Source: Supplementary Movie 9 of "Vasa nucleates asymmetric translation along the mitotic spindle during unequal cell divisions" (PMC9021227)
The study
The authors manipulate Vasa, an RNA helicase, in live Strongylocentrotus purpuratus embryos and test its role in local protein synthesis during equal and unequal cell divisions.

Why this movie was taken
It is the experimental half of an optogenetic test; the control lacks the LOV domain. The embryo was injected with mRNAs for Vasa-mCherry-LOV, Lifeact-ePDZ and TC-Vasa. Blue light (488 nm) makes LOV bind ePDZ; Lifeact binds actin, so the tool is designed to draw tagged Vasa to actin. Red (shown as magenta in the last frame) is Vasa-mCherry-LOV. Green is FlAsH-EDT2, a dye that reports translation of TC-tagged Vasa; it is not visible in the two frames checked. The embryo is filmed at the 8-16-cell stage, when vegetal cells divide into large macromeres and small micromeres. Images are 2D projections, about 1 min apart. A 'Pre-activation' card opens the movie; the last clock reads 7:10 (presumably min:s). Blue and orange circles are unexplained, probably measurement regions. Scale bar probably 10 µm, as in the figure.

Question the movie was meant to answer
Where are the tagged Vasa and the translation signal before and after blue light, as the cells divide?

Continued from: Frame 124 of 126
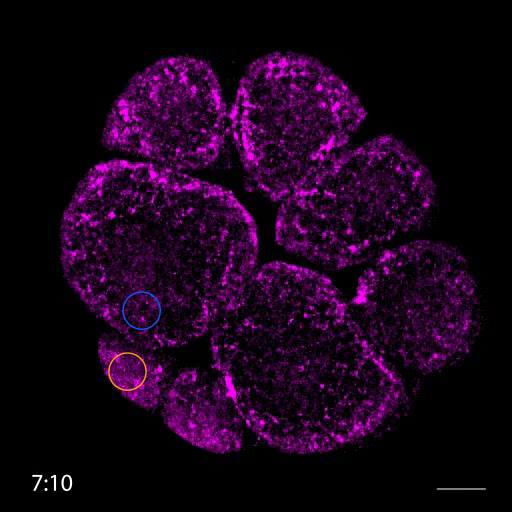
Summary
Sea urchin vegetal cells divide unequally, each leaving a large macromere and a small micromere, and Vasa normally associates with the spindle and enriches in micromeres in this species. Here blue light should bind Vasa-mCherry-LOV to Lifeact-ePDZ on actin, which is densest at the cortex.

Before activation, one vegetal division was finishing. Vasa filled both micromeres, formed a compact, probably spindle-pole focus in one macromere, and was diffuse elsewhere with a weak rim. The post-activation series restarts the clock at 0:00 with the divisions further on and the rim already about four times the macromere interior, though the whole image is dimmer. By 0:43 the focus had largely gone. By 3:35 the rims had brightened about fourfold, but the interiors rose as much, so the rim's share did not grow. From 4:18 to 7:10 Vasa signal rose, fell and recovered in rim and cytoplasm, probably through detection or focus, while the rim and its coarse patches persisted: retention rather than fresh recruitment. The micromeres stayed diffusely Vasa-rich.

FlAsH, nearly absent at 0:00, appeared in every cell by 2:09, rose steeply until about 5:01, then slowed. It was mostly cytoplasmic, and densest in the macromeres' outer cytoplasm and in two animal cells.

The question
The movie answers this partly. Before light, tagged Vasa lies in both micromeres, one macromere focus and a weak rim (frame 15). At the start of the post-activation series a clear rim is present (frame 111), with almost no FlAsH (frame 43). The focus is then lost, while the rim persists and the micromeres keep much of their Vasa (frames 117 and 124). FlAsH becomes widespread, peripheral in macromeres but without a sharp cortical rim, and the circled micromere ends within the range of the animal cells (frames 82, 87 and 95).

The companion no-LOV control helps separate causes. It also loses Vasa from the macromere poles within minutes of mitotic exit, so the focus loss needs no tethering. It forms no Vasa rim, which supports light-driven tethering, and its FlAsH gathers mainly in the micromeres rather than in every cell. Vasa's cortical enrichment and a wider FlAsH distribution are therefore supported, but translation at the cortex itself is not shown. Each movie is one embryo, and brightness changes across the whole embryo weaken any measure of how much Vasa moved.

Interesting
1. Micromeres retain diffuse Vasa while other cells show rims (frames 117 and 124). Local partners may hold Vasa, or tether sites may be scarce. Retention is fairly certain, its cause is not. Photobleaching recovery with and without light, plus imaging labelled Lifeact-ePDZ, would separate these.

2. Coarse Vasa patches persist at animal-cell contacts and the second macromere–micromere junction (frames 117 and 124). They may mark actin-rich contacts, division remnants or stable RNA–protein complexes. I am confident they persist, but unsure of their nature, since patchy edges were present when the post-activation series began. Actin and midbody markers, low-dose latrunculin and a dark control would help.

3. FlAsH rises in all cells here, with only a small micromere lead over the macromeres (frames 82 and 95), whereas the no-LOV control is strongly biased to micromeres. Drawing Vasa to actin may spread translation, or remove the bias that spindle Vasa normally creates. The difference between the two movies is clear, its meaning moderate at best, because display, stage, depth and dye access could contribute. Puncta match Vasa only weakly, even after correcting an offset of about 1.4 µm between the channels. Puromycin labelling of nascent chains, with a translation inhibitor, an untagged-Vasa control for FlAsH and more embryos at matched settings, would test this.

